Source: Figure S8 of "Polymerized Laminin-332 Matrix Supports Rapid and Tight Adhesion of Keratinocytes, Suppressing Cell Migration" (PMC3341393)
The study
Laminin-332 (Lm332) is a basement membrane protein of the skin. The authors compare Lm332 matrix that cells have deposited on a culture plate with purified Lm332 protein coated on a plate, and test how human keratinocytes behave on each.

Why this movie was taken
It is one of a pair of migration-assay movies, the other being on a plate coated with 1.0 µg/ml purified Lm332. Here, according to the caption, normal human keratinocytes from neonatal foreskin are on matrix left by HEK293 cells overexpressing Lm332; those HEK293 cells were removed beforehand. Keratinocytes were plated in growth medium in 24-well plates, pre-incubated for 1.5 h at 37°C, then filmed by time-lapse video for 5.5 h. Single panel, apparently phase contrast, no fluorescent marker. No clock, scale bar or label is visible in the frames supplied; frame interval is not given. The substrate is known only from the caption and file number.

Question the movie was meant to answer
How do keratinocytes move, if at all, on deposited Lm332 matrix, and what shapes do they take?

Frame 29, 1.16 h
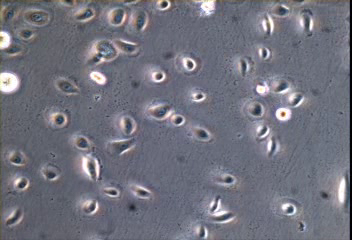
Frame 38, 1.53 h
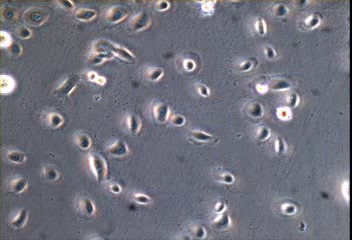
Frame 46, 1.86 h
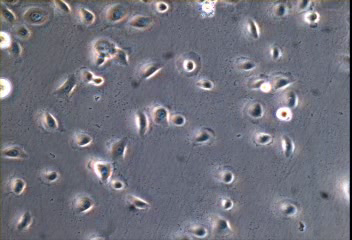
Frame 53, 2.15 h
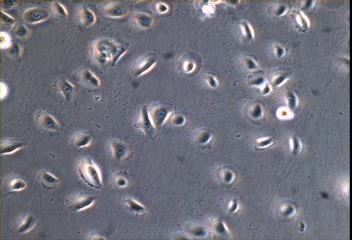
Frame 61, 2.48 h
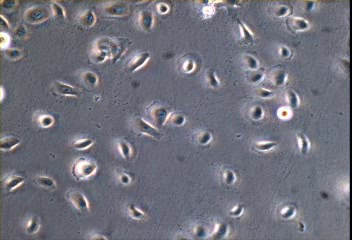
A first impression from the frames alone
Late furrow regression leaves one body after a nearly complete division. Seen in the frames: a clear waist forms by about 1.28 h, two dark bodies persist inside one smooth outline near 2.15 h, the notch fills by 2.48 h, and one oval cell remains to the end. Inference: cytokinesis failed and the cell is binucleate; nuclei cannot be counted here and two tightly overlapping sisters are not fully excluded. The lamella of the flat cell just below lies against or very near the dividing cell during furrowing (about 1.4 to 1.9 h), so mechanical interference by a neighbour is a local cause to consider besides weak adhesion. Known: loss of β1 integrin or a soft matrix causes such failures in dermal fibroblasts (PMC4571092).

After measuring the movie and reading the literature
One skin cell starts dividing, then re-merges
One human skin cell (1 of 3 clearly seen to divide in this film, or 1 of 4 with a probable one) pinched into two rounded halves, but the pinch opened again and a single cell remained for the last three hours.

The tests that would prove this (counting nuclei, a membrane or midbody label, division counts on both substrates) cannot be run on these unlabelled movies. What follows rests on one cell: 1 of 3 clear divisions in this movie, or 1 of 4 with a probable one, and none of 1 in the companion movie.

An animal cell divides by pinching in a furrow and then cutting the last bridge. If the bridge is not cut, the furrow can reopen. This keratinocyte is a bright ball from frame 1, elongates at 28, has a waist by 31 and two rounded lobes by 37-45. From frame 46 the waist widens, the lower notch fills, and by 59 one oval body remains, as it does for about 3 h. The bright boundary between the two dark cores falls from 194 to 69 on a background near 108, while their spacing shrinks from 10.3 to 5.0 pixels. Three completed divisions, two here and one on purified laminin, keep a boundary of 186-245 and move apart. Every third frame is a copy, which does not alter the order of events.

Late furrow regression is the best explanation, about 87%. Two tightly apposed sisters remain possible at about 10%. Two nuclei are inferred. The merged cell's dark core is larger than most sisters' cores but overlaps that of a mother cell, and late texture flickers between one and two minima, so neither settles it.

The cause is untested. The neighbour suggested by the first reader meets the left pole, not the furrow. The cell was already round 1.5 h after plating and for over an hour more, while two controls were spread cells that rounded for under an hour. That is only a lead: other round cells never divide, so roundness does not show mitosis, and another initially round cell probably divided. A matrix effect cannot be judged from these numbers.

The source paper uses the movies for migration speed. Its text passages and Figures 6, 7, 8 and 10 score no divisions. The nearest known result is late regression in dermal fibroblasts on soft or no matrix; human hepatocytes do the same, and binucleate keratinocytes occur in human epidermis. What is left as new is a single live example in a keratinocyte on laminin-332 matrix: a real event, probably an ordinary accident of division. Histone and membrane labels with many cells counted on both substrates would decide more.

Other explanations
1. Two complete sisters tightly apposed or overlapping (about 10%). For: small compressed unlabelled video. Against: boundary halo vanishes and no separation in about 3 h, unlike 3 of 3 measured completed pairs.
2. Re-fusion of sisters through an uncut bridge: indistinguishable here from late regression.
3. Pseudo-furrow by blebbing or dying without mitosis (about 3%). Against: ordered elongation, symmetric waist, two equal lobes as in A and B, then spreading and movement. For: no chromosomes are visible.
4. Neighbour pressing the furrow, as the cause (about 5%). Contact seen is at or near the left pole; division A completed with close neighbours. Not excluded below this resolution.
5. Effect of deposited matrix: untestable with 1 failure in 3-4 divisions and 1 division on the other substrate.
6. Programmed endomitosis with differentiation: possible, no marker.

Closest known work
Nearest: PMC4571092 (opened). Primary human dermal fibroblasts form a furrow and bridge, then regress and become binucleate on soft substrate (about 23%); about 26% binucleate after beta1 integrin siRNA, under 2% failure on fibronectin. Same: time-lapse late regression, often in replated mitotic cells. Differs: fibroblasts, fibronectin gels, nuclei stained and counted.
PMC11090133 (opened): human hepatocyte organoids, late furrow regression in 5-8% of M phases. Same visible order, other cell type, labels.
PMC5058720 (opened): non-adherent fibroblasts furrow but do not finish; candidate mechanism only.
PMC3004957 (opened): binucleate keratinocytes in human epidermis, ascribed to endomitosis. Same cell type and presumed endpoint; no live regression in passages read.
PMC5339885 (opened): Clasp2-deficient mouse keratinocytes, longer divisions and polyploidy; no furrow regression in passages read.
Left as new: only the example itself, one keratinocyte on laminin-332 matrix. No matching report surfaced; open titles and abstracts only.

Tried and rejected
- Duplicate or spliced frames: every third frame is a copy; the event spans many unique images.
- Neighbour at the furrow: contact is at the left pole.
- Abnormally small mother: round-stage bright area 135-145 px, against 156-167 (A), 143-144 (B), 182 (F). Somewhat at the small end, not decisive.
- Late nuclear count: minima flicker between one and two.
- Bright round body as a mitosis marker: the detector also finds cells that never divide, so prolonged mitosis is not shown.
- Second regression in S7 or S8: none recognised; three-frame sampling could miss a short one.
- Division F (about 263,90): two cells emerge where one blebbing ball was, but a hidden second cell is not excluded, so it is counted only as probable.

